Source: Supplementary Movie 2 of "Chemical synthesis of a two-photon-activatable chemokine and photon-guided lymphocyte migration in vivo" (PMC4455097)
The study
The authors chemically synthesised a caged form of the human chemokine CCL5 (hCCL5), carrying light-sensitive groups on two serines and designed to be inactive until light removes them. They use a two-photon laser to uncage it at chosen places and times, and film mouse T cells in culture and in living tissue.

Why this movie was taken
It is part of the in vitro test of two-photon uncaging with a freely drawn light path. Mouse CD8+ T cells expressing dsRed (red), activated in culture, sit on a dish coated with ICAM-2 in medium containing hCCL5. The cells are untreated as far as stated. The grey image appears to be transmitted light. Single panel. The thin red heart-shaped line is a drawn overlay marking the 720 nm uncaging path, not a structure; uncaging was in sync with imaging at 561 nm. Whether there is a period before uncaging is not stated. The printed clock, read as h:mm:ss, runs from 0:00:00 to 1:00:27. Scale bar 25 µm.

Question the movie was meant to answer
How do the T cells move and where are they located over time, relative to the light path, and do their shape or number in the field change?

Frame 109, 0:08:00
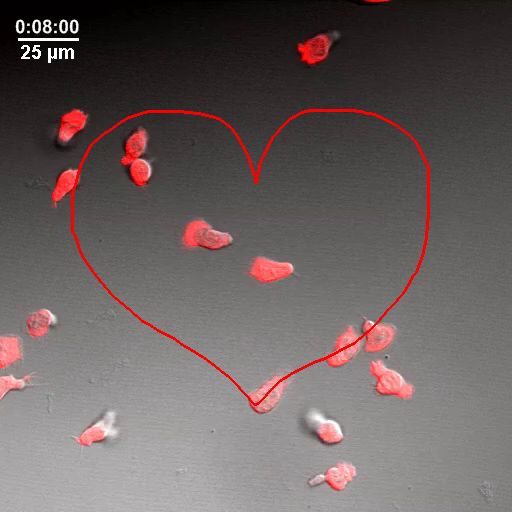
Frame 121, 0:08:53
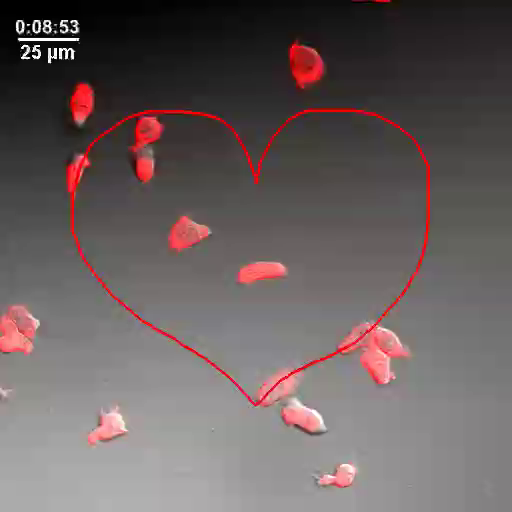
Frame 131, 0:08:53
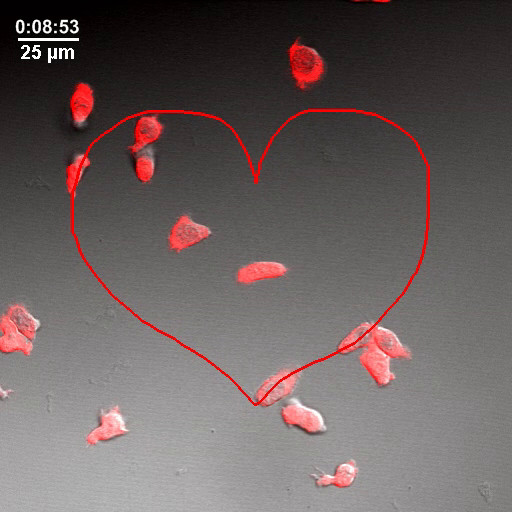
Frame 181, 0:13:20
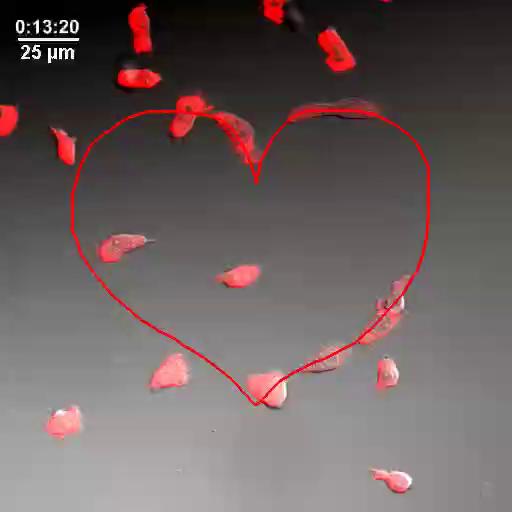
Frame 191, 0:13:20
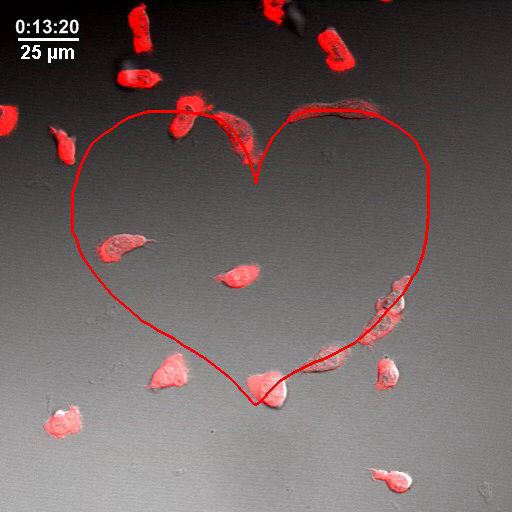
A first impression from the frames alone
DsRed loss appears to switch on at about 0:10, which may date the start of uncaging and give an internal baseline. Seen: cells lie on the lower right flank and tip from about 0:06-0:08 and stay clearly labelled through 0:09:46. The cell then moving up from the tip is dimmer at 0:11:33 and nearly grey by 0:13:20-0:15:06. The right-arc cell touches the line at about 0:09:46 and is already dim at 0:11:33. The left-arc cell also looks dimmer than its off-line neighbour at 0:11:33. Later right-flank arrivals dim within one to three minutes. Inference: the same stretch of path changes from not bleaching to bleaching, so strong laser exposure probably began at about 0:09-0:11. The first ~9 minutes would then be a baseline, and early approaches such as the tip alignment at 0:08 would be ordinary crawling. The clear capture and stretching from 0:11 onward would follow the switch. The notes concluded that nothing visible dated the onset.

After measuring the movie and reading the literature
Label fading does not date laser start at 0:10
T cells that settle on the light path lose their red label, but all three cells that could be followed there before 0:09 were already fading by 0:08, and other cells later sat on the path for minutes without measurable fading, so the label does not show that the laser came on at about 0:10.

First, what cannot be tested: no acquisition metadata, no unclipped intensities, no second dsRed movie with a drawn path. The onset of the laser therefore stays undated.

When activated T cells crawl onto a path that releases CCL5, they stop, stretch along it and, on the right side, lose their dsRed. The first reader thought cells stayed red until about 0:10 and proposed that the laser came on at 0:09-0:11.

The fading is real: off-line cells keep their saturated fraction (median factor 1.00 over 66 intervals of 1.8 min) while right-side cells turn grey. The timing does not hold. New images come every 53 s and red is clipped in many cell pixels, hiding the first losses. Followed individually, 3 of 3 cells on the line at 5-9 min were fading by 8.0 min, in the lowest 0-3% of off-line intervals. A grey-centred cell is plain at 0:09:46. The tip cell's decline shows no break at 9-11 min.

One cell speaks for some delay. It crossed the line at 0.9-2.7 min unfaded, then lost nearly all its saturated pixels within two minutes of returning at 10.7 min, for similar exposure. But the places differ, and place matters: after 10 min, 2 of 2 cells near the tip or lower left sat on the line for about 2.7 min with little or no loss while right-side cells faded. Lack of fading in early visits is thus not proof that the laser was off.

Behaviour is equally open. Crowding on the line rises from about 6-8 min. In Movies 5 and 6, with a stated second-minute start, it rises within one or two minutes. An onset at 3-7 min is plausible by that yardstick (inference), but few cells were near the heart early, and the hinge fits were not accurate in those calibration movies.

The source paper gives no onset for this movie and I found no mention of fading; Figure 2b shows grey cells without comment. DsRed is known to bleach fast near 750 nm with roughly third-power dependence, so uneven fading along a path is unsurprising (inference).

The switch at 0:10 is best read as an impression made by clipping and cell position on top of ordinary photobleaching. Approaches at 0:08 should not be called a pre-laser baseline.

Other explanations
1) Onset at 0:09-0:11 (first reader). For: A's second visit; the right-arc cell. Against: 3 of 3 cells fading by 8.0 min, and a grey-centred cell at 0:09:46. About 5%.
2) Onset at about 3-7 min, giving a shorter baseline. For: A unfaded at 0.9-2.7 min; early visitors touched the line and left (seen, not counted systematically); line enrichment over background was 0-1.5 to 7.1 min, then 1.9, 2.4, 3.4, 3.9 and 10 by 14.2 min, hinge 7.7 (6.3-9.2) or 6.4 min (5.1-7.4) depending on window. In Movie 6 enrichment was 1.0, 2.0, 4.1 in minutes 1-2, 2-3, 3-4 and in Movie 5 0.4, 0.3, 1.2, 2.0 in minutes 1-2 to 4-5. Against: one movie, few cells near the line early, hinge moves with window, hinge fits in Movies 5/6 gave 1.3 and 0.5 min rather than the stated 2. About 45%.
3) Light on from 0 or minute 2, with uneven fading and clipping. For: 2 of 2 later cells near the tip or lower left unfaded for about 2.7 min on the line. Against: slower gathering than Movie 6, and A. About 50%.
4) Flattening or focus. For: flattening on the line could lower clipping. Against: T's area was flat (1304, 1312 px at 5.3, 9.8 min) while red fell, and cells end grey. About 5% as main cause.
5) 561 nm imaging bleaching. Against: off-line median factor 1.00. Under 3%.
Rivals 1-3 divide the onset question; 4-5 concern the cause of fading.

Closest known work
PMC8775990 (opened) is nearest: multiphoton bleaching of red fluorescent proteins; it reviews work in which DsRed in CHO cells bleaches at 760 nm with about third-power dependence and far faster near 750 than 950 nm. Same: DsRed under near-infrared pulses; differs: static cells, no chemokine, not 720 nm. PMC4455097 (opened): source paper; fading visible in Fig. 2b, not discussed or timed. PMC4876456 (not opened, abstract): deliberate cell tagging by bleaching. What is left as new: only a timing note on one movie.

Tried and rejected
Background-grey or noise step as a marker of laser onset: none clear in the heart movie, but none sharp at the known onset in Movies 5/6 either, so uninformative. Hinge fits to T's log intensity: best breaks 2.25 and 14.0 min, but the early one reflects clipping (off-line slope -0.048/min as the cell moved over brighter background). Censored median per cell: dominated by halo. Hinge fits in Movies 5/6 missed the stated onset, so minute bins were used. Automatic segmentation merged the right cluster at 8.9-12.4 min, so hand ellipses were used and identities of B and C after 8.0 min are uncertain. Left-arc early visits: not used, because on-line cells on the left remain red even at 13-24 min.

